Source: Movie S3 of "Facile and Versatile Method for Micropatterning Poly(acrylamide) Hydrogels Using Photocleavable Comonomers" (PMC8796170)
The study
The authors build light-sensitive caged amines into soft poly(acrylamide) hydrogels, uncage them with UV in chosen shapes, attach dyes or cell ligands there, and culture cells on the gels.

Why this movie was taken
It belongs to a proof of principle for traction force microscopy using a regular printed grid as position marker. A live rat embryonic fibroblast (REF52) stably expressing paxillin-YFP (green; paxillin marks focal adhesions) sits on a gel coated with fibronectin using sulfo-SANPAH. The gel carries a square grid of 1 µm dots spaced 3 µm apart, labelled with AlexaFluor 568 (red). The related still figure used a 7 kPa gel; the movie's stiffness is not stated. Confocal time lapse, 6 frames, clock 0 to 25 min (about 5 min apart). Left: whole field, scale bar 20 µm; right: apparently the boxed region enlarged. For reference images the authors killed cells with NaOH; whether this was done during this movie is not stated.

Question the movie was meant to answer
Do the grid dots change position near the cell over time, and if so where?

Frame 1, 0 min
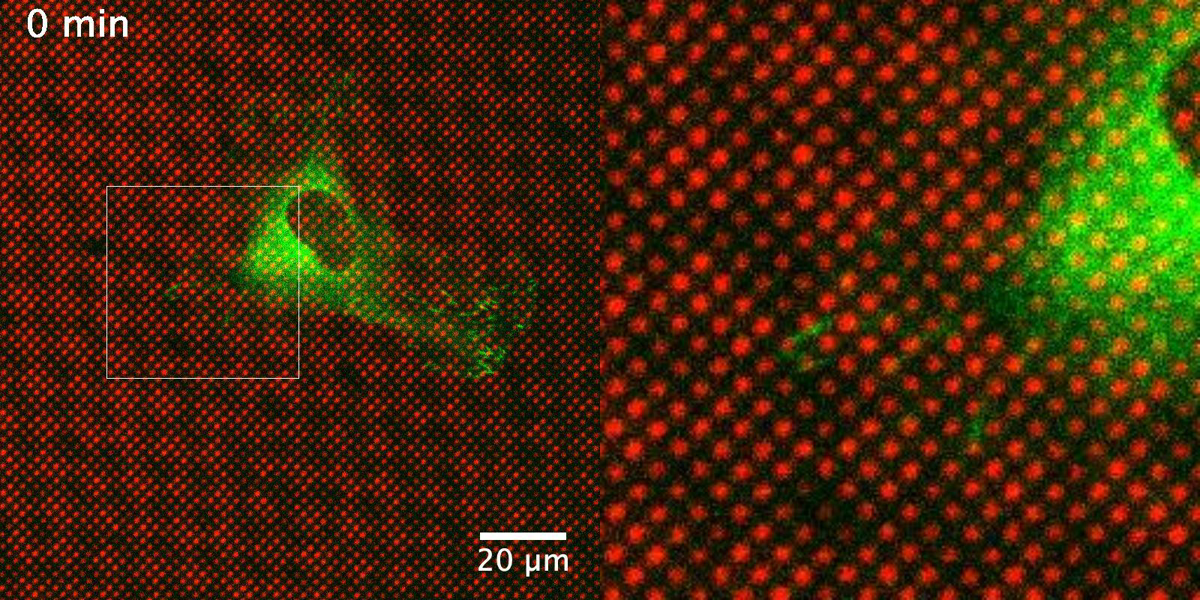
This fibroblast is spread and polarised, and it is anchored to an elastic gel that can report its pull. In fibroblasts generally, integrins grip fibronectin, and paxillin joins the adhesion complexes that link them to actin. Myosin II contracts the actin stress fibres, so force passes through the adhesions and drags the gel surface, usually inward toward the cell body. The printed dots move with the gel, so their displacement can be converted to traction if its stiffness and unstressed positions are known.

Paxillin-YFP is brightest beside the nucleus, which excludes it. This is probably mostly soluble paxillin in the thick cell body rather than dense adhesion. Three outlying regions carry small paxillin spots and streaks, the likeliest anchorage sites: the tip of a long protrusion (the brightest), a short end on the other side of the nucleus, and, inside the enlarged region, a thin, dim lamella reaching well beyond the bright body.

The gel already seems strained. Compared with the regular grid far from the cell, dots lie displaced toward the body at all three sites, by roughly 0.7–0.9 µm at the short end and about 0.4 µm at the lamella contacts and the long tip, against about 0.1 µm of scatter in the distant grid. That is what an inward pull at each end would produce. A regular printed array can stand in for a relaxed image in this way (PMC5056408), but uneven printing could add to these values, so they are estimates. The gap in the grid beside the body is simply a place where dots are missing or very dim.

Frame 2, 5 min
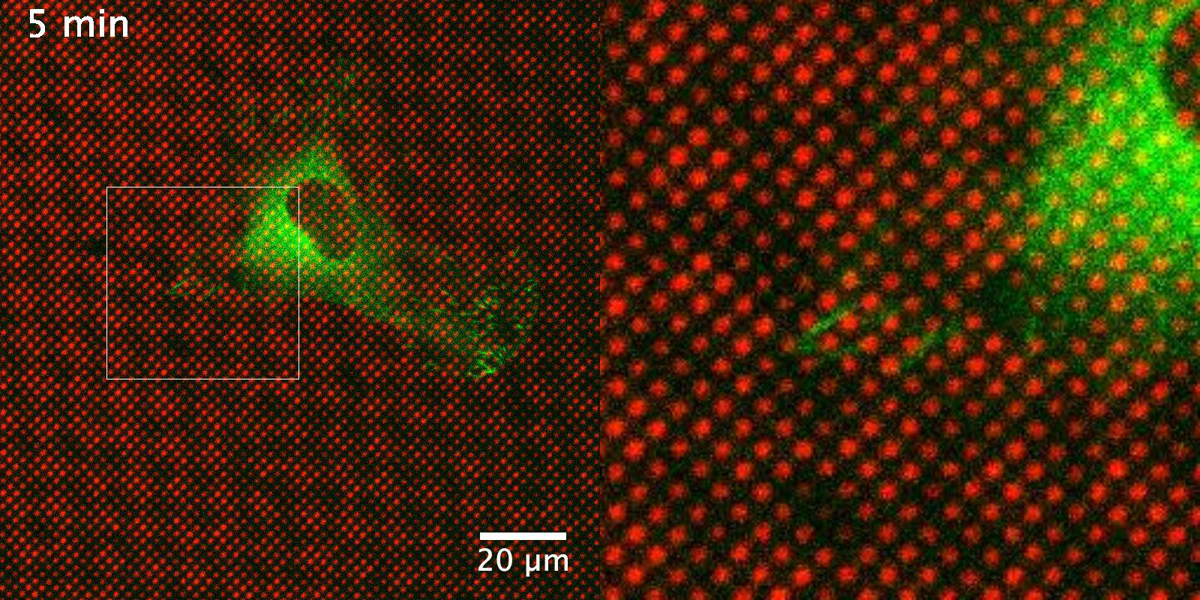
The fibroblast is strengthening its grip at the thin lamella while its nucleus moves toward the short end. The outer lamella contact lengthens from about 4 to 6 µm along a line toward the body, and the short streaks closer in, already faintly present, become longer and clearer. A spot nearer the lower edge of the enlarged region disappears. That fits paxillin joining adhesions that lengthen along the actin pulling on them while others disassemble, a turnover known to take minutes in fibroblasts.

The cell keeps its three-ended outline, but the nucleus and the paxillin band beside it have moved about 2.6 µm toward the short end, and diffuse paxillin has withdrawn from the body's lower margin. Total paxillin signal barely changes, so this is movement rather than fading.

The gel responds slightly. Relative to the distant grid, dots at the short end and around the lamella contacts move about 0.07–0.08 µm toward the body, small but a few times the 0.02 µm scatter of quiet regions. The cell therefore probably pulls a little harder at both ends, though a displacement this small needs the later frames to confirm it.

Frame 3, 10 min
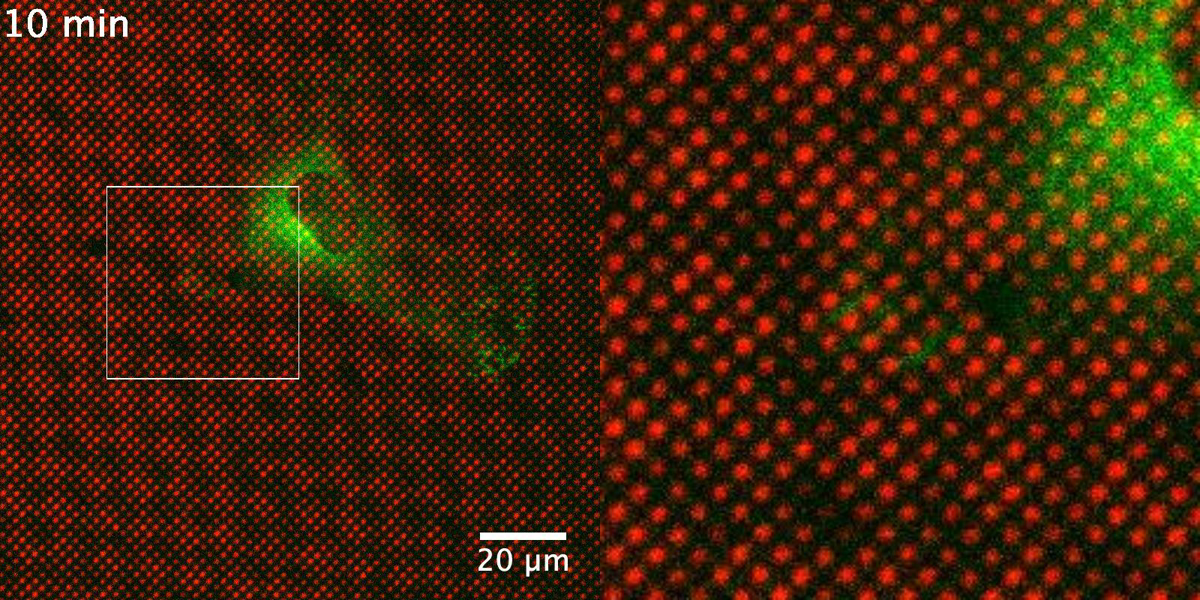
The fibroblast is drawing in its lamella edge while still holding the gel there. The outer paxillin streak lies about 2.2 µm nearer the body and has shortened to roughly 3 µm, whereas the inner streak stays almost in place. Either the outer adhesion slides inward or its outer end disassembles while paxillin joins at the inner end. The remaining contacts have dimmed by about a third, but so have the spots at the long tip and the whole cell, so the dimming does not show local disassembly. Because the grid stays sharp, a large focus change in the gel plane is unlikely; bleaching or a small shift of the section may contribute.

The nucleus moves another 1.5 µm toward the short end, and diffuse paxillin recedes further from the body's lower flank, so the cell body is being carried over the gel.

The gel deforms further: dots at the short end move another 0.1 µm toward the body, and those at the lamella contacts and just above them another 0.06–0.09 µm inward. Beneath the withdrawn flank, dots begin to shift the opposite way, by about 0.04 µm, a hint of relaxation. The cell therefore seems to be increasing its pull at two ends while unloading the flank it is leaving. The gap in the grid stays put, which favours a print or surface defect.

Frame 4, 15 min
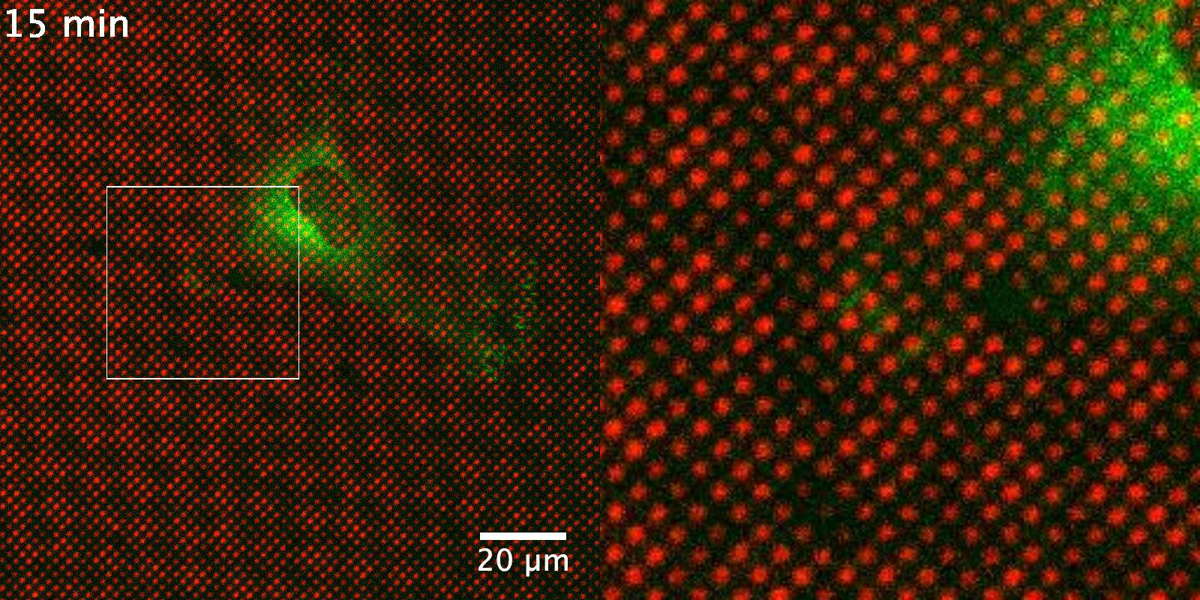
The fibroblast keeps its lamella contacts while the edge there creeps inward. The outer streak moves roughly another 0.9 µm toward the body, bringing it about 3 µm inward since 5 min, and the inner one remains nearby. They are small and dim, but no weaker than at 10 min, and total paxillin is steady over this interval, so net loss of paxillin from them is not evident. The body keeps moving too: the nucleus advances another 1.5 µm toward the short end, and diffuse paxillin withdraws further from the lower flank.

At the long protrusion's tip, some contacts set back from the edge fade while others become more evident along the outer margin. That end remains anchored, and its contacts appear to turn over toward the edge.

The gel follows only slightly. Short-end dots move about 0.05 µm farther inward, reaching 0.22 µm since the start. Around the lamella contacts, movement of about 0.05 µm runs sideways, toward the short end, rather than farther in, while dots beneath the withdrawn flank continue to relax by about 0.03 µm. Steps this small are near the limit one by one, but they extend the earlier trend. The lamella's pull has probably stopped growing while the short end's continues.

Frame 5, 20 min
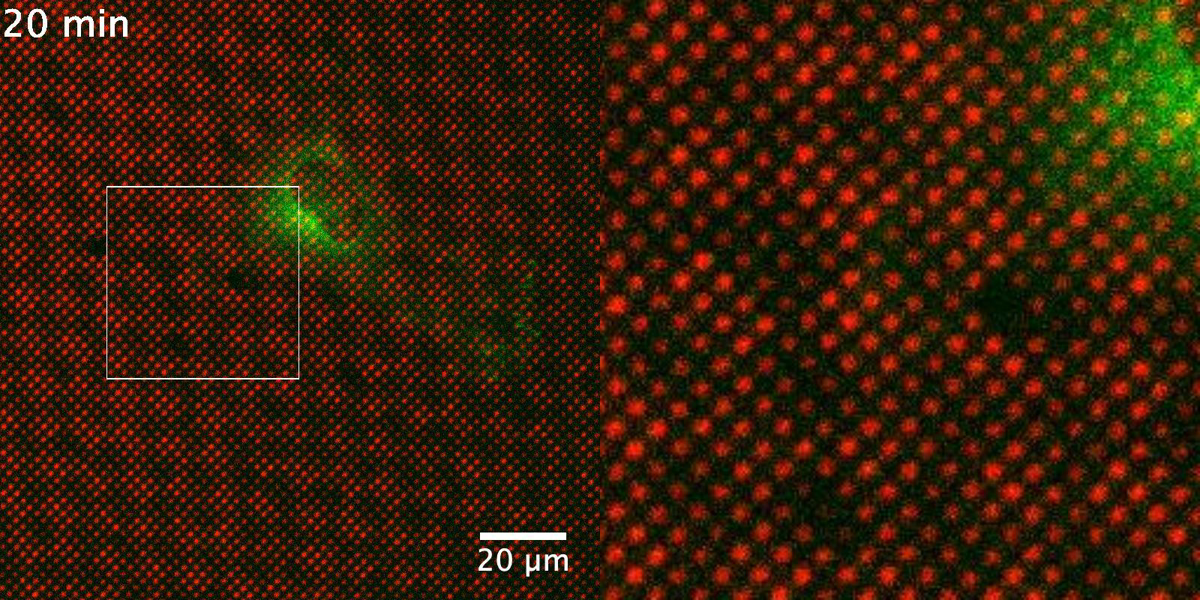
The fibroblast loses its contacts at the lamella, while both of its other ends stay attached. The discrete streaks are gone, leaving only a faint haze along the lamella edge. Paxillin also falls by about a quarter across the cell body and long tip, which bleaching or a slight change of section could explain, but a loss of that size would have left the streaks above background. The adhesions have therefore probably disassembled, perhaps weakened by the inward shift that preceded this. At the long tip, spots remain distinct, with many along the outer margin; at the short end a few faint ones persist.

The nucleus moves about 1.5 µm farther toward the short end, and the lower flank withdraws again.

The gel responds unequally. Short-end dots move about 0.12 µm more toward the body, reaching roughly 0.34 µm since the start, far above the 0.02 µm scatter of quiet regions, so stage drift does not explain it. Around the former lamella contacts, inward motion has stopped and dots have shifted only about 0.04 µm back outward; those beneath the withdrawn flank relax similarly. The cell is probably pulling harder on the short end, while most of the lamella's strain remains, perhaps held by neighbouring contacts too dim to see.

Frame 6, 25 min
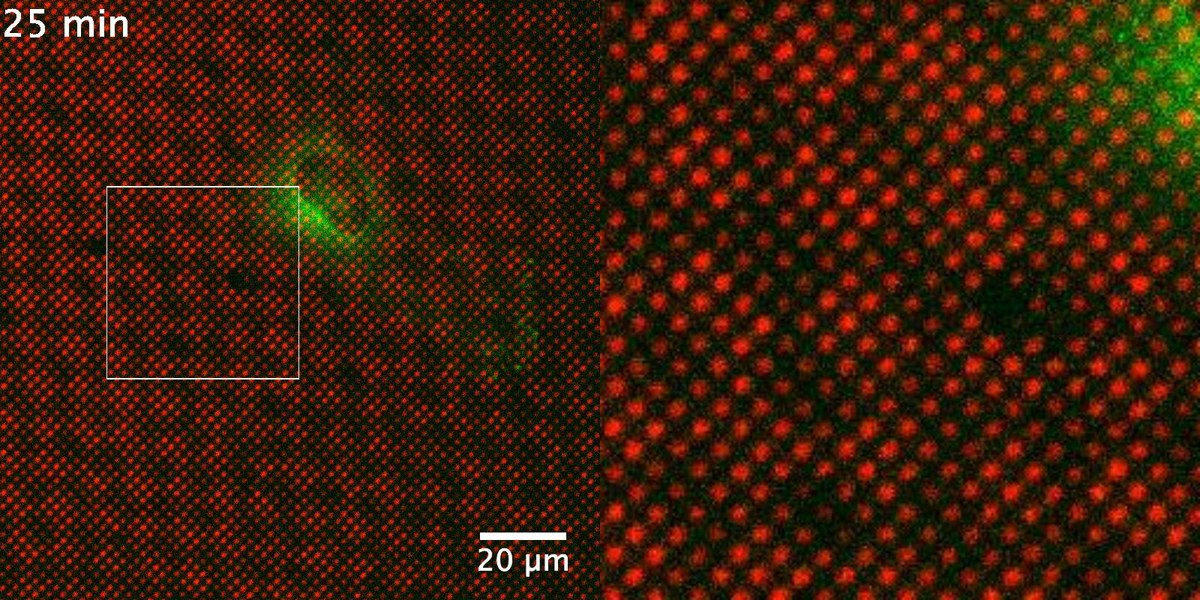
The fibroblast completes its withdrawal from the lamella, and the gel there springs back. The last haze of paxillin at the lamella edge has gone, and dots at the former contacts move about 0.13 µm outward, away from the body, undoing most of the inward shift they had gained. Dots under the withdrawn flank also relax, ending about 0.17 µm from their starting positions. This is the recoil expected when a contact stops pulling on an elastic gel, although it became clear only after the paxillin streaks had vanished.

The cell body moves toward the short end. The nucleus travels another 2.3 µm, about 9 µm in all, with the bright paxillin band beside it. Its outline keeps nearly the same area, so refocusing is an unlikely explanation; actomyosin pulling from the short end is a plausible one. At the long tip, discrete paxillin spots still line the outer margin, so that end remains attached.

Strain persists nearer the body. Dots beneath its upper flank move another 0.13 µm toward the short end, while those at the short end stop moving inward and shift sideways, remaining about 0.33 µm from where they began. Dots in a far corner of the field also move, by at least as much and away from this cell; another cell out of view is a possible cause.

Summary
A fibroblast grips fibronectin through integrin adhesions containing paxillin. Actomyosin pulls on these adhesions, and the elastic gel, marked by the printed dots, strains until it balances that pull. At 0 min the cell was spread, with paxillin contacts at the tip of its long protrusion, at a short end across the nucleus, and on a thin, dim lamella. The grid already appeared drawn inward at all three.

By 5 min the outer lamella contact lengthened into a streak pointing toward the body. It then shifted about 3 µm inward by 15 min, was gone by 20 min, and the lamella edge withdrew by 25 min. Meanwhile the nucleus and its paxillin band moved about 9 µm toward the short end, and the body's lower flank withdrew by more than 10 µm. Paxillin signal fell by the same fraction, to about 45%, in the body and at the long tip, which suggests bleaching or a small change of section; at the lamella it fell to about 6%, so loss there was real. The cell therefore let go on one side and moved its body toward another end while the long tip stayed attached.

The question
Yes: the dots move, by a few tenths of a micrometre against about 0.02–0.03 µm of scatter in quiet parts of the grid. The largest shift near the cell is at the short end, where dots move toward the body to about 0.34 µm by 20 min and then hold. At the lamella contacts they move inward by 0.1–0.15 µm until 10–15 min, then recoil by about 0.13 µm between 20 and 25 min, after the contacts vanish. Beneath the withdrawn lower flank they relax outward, by about 0.17 µm in total; beneath the upper flank they are carried about 0.3 µm toward the short end. Dots at the long tip move only about 0.1 µm, too near the uncertainty to interpret. The grid's missing patch stays in place and is only unmasked as diffuse paxillin leaves. Dots in one far corner move as well, away from this cell, possibly because of a neighbour out of view. These are displacements; traction needs the gel's stiffness, and absolute values need a relaxed image or trust in the grid's regularity, an approach shown with another printed array (PMC5056408).

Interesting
First, the outer lamella contact shifted about 3 µm inward while the gel beneath moved only about 0.1 µm, so the contact did not simply ride on the gel. The gel was pulled inward before and during this shift, and the contact then vanished. In other cells, a local rise in traction precedes inward sliding and disassembly of adhesions (PMC11217342); the order here is compatible, but frames 5 min apart cannot separate sliding from inward re-formation. Confidence is moderate. Faster TIRF imaging with photoactivated paxillin could separate these.

Second, the nucleus moved toward the end where inward gel displacement grew most, as the opposite flank relaxed. Unequal actomyosin pull may be repositioning the body. Confidence is high for the movement, since the nuclear outline kept its size, and low for the cause. Myosin inhibition, or cutting the short end's stress fibres, would test it.

Third, the long tip kept discrete contacts throughout, with some set back from the edge fading while others became prominent along the outer margin, yet the gel there changed little. The cell may hold that end at steady load while renewing its contacts. Confidence is low to moderate. Bleach-corrected lifetimes and FRAP at all three ends, combined with local traction, would test it.

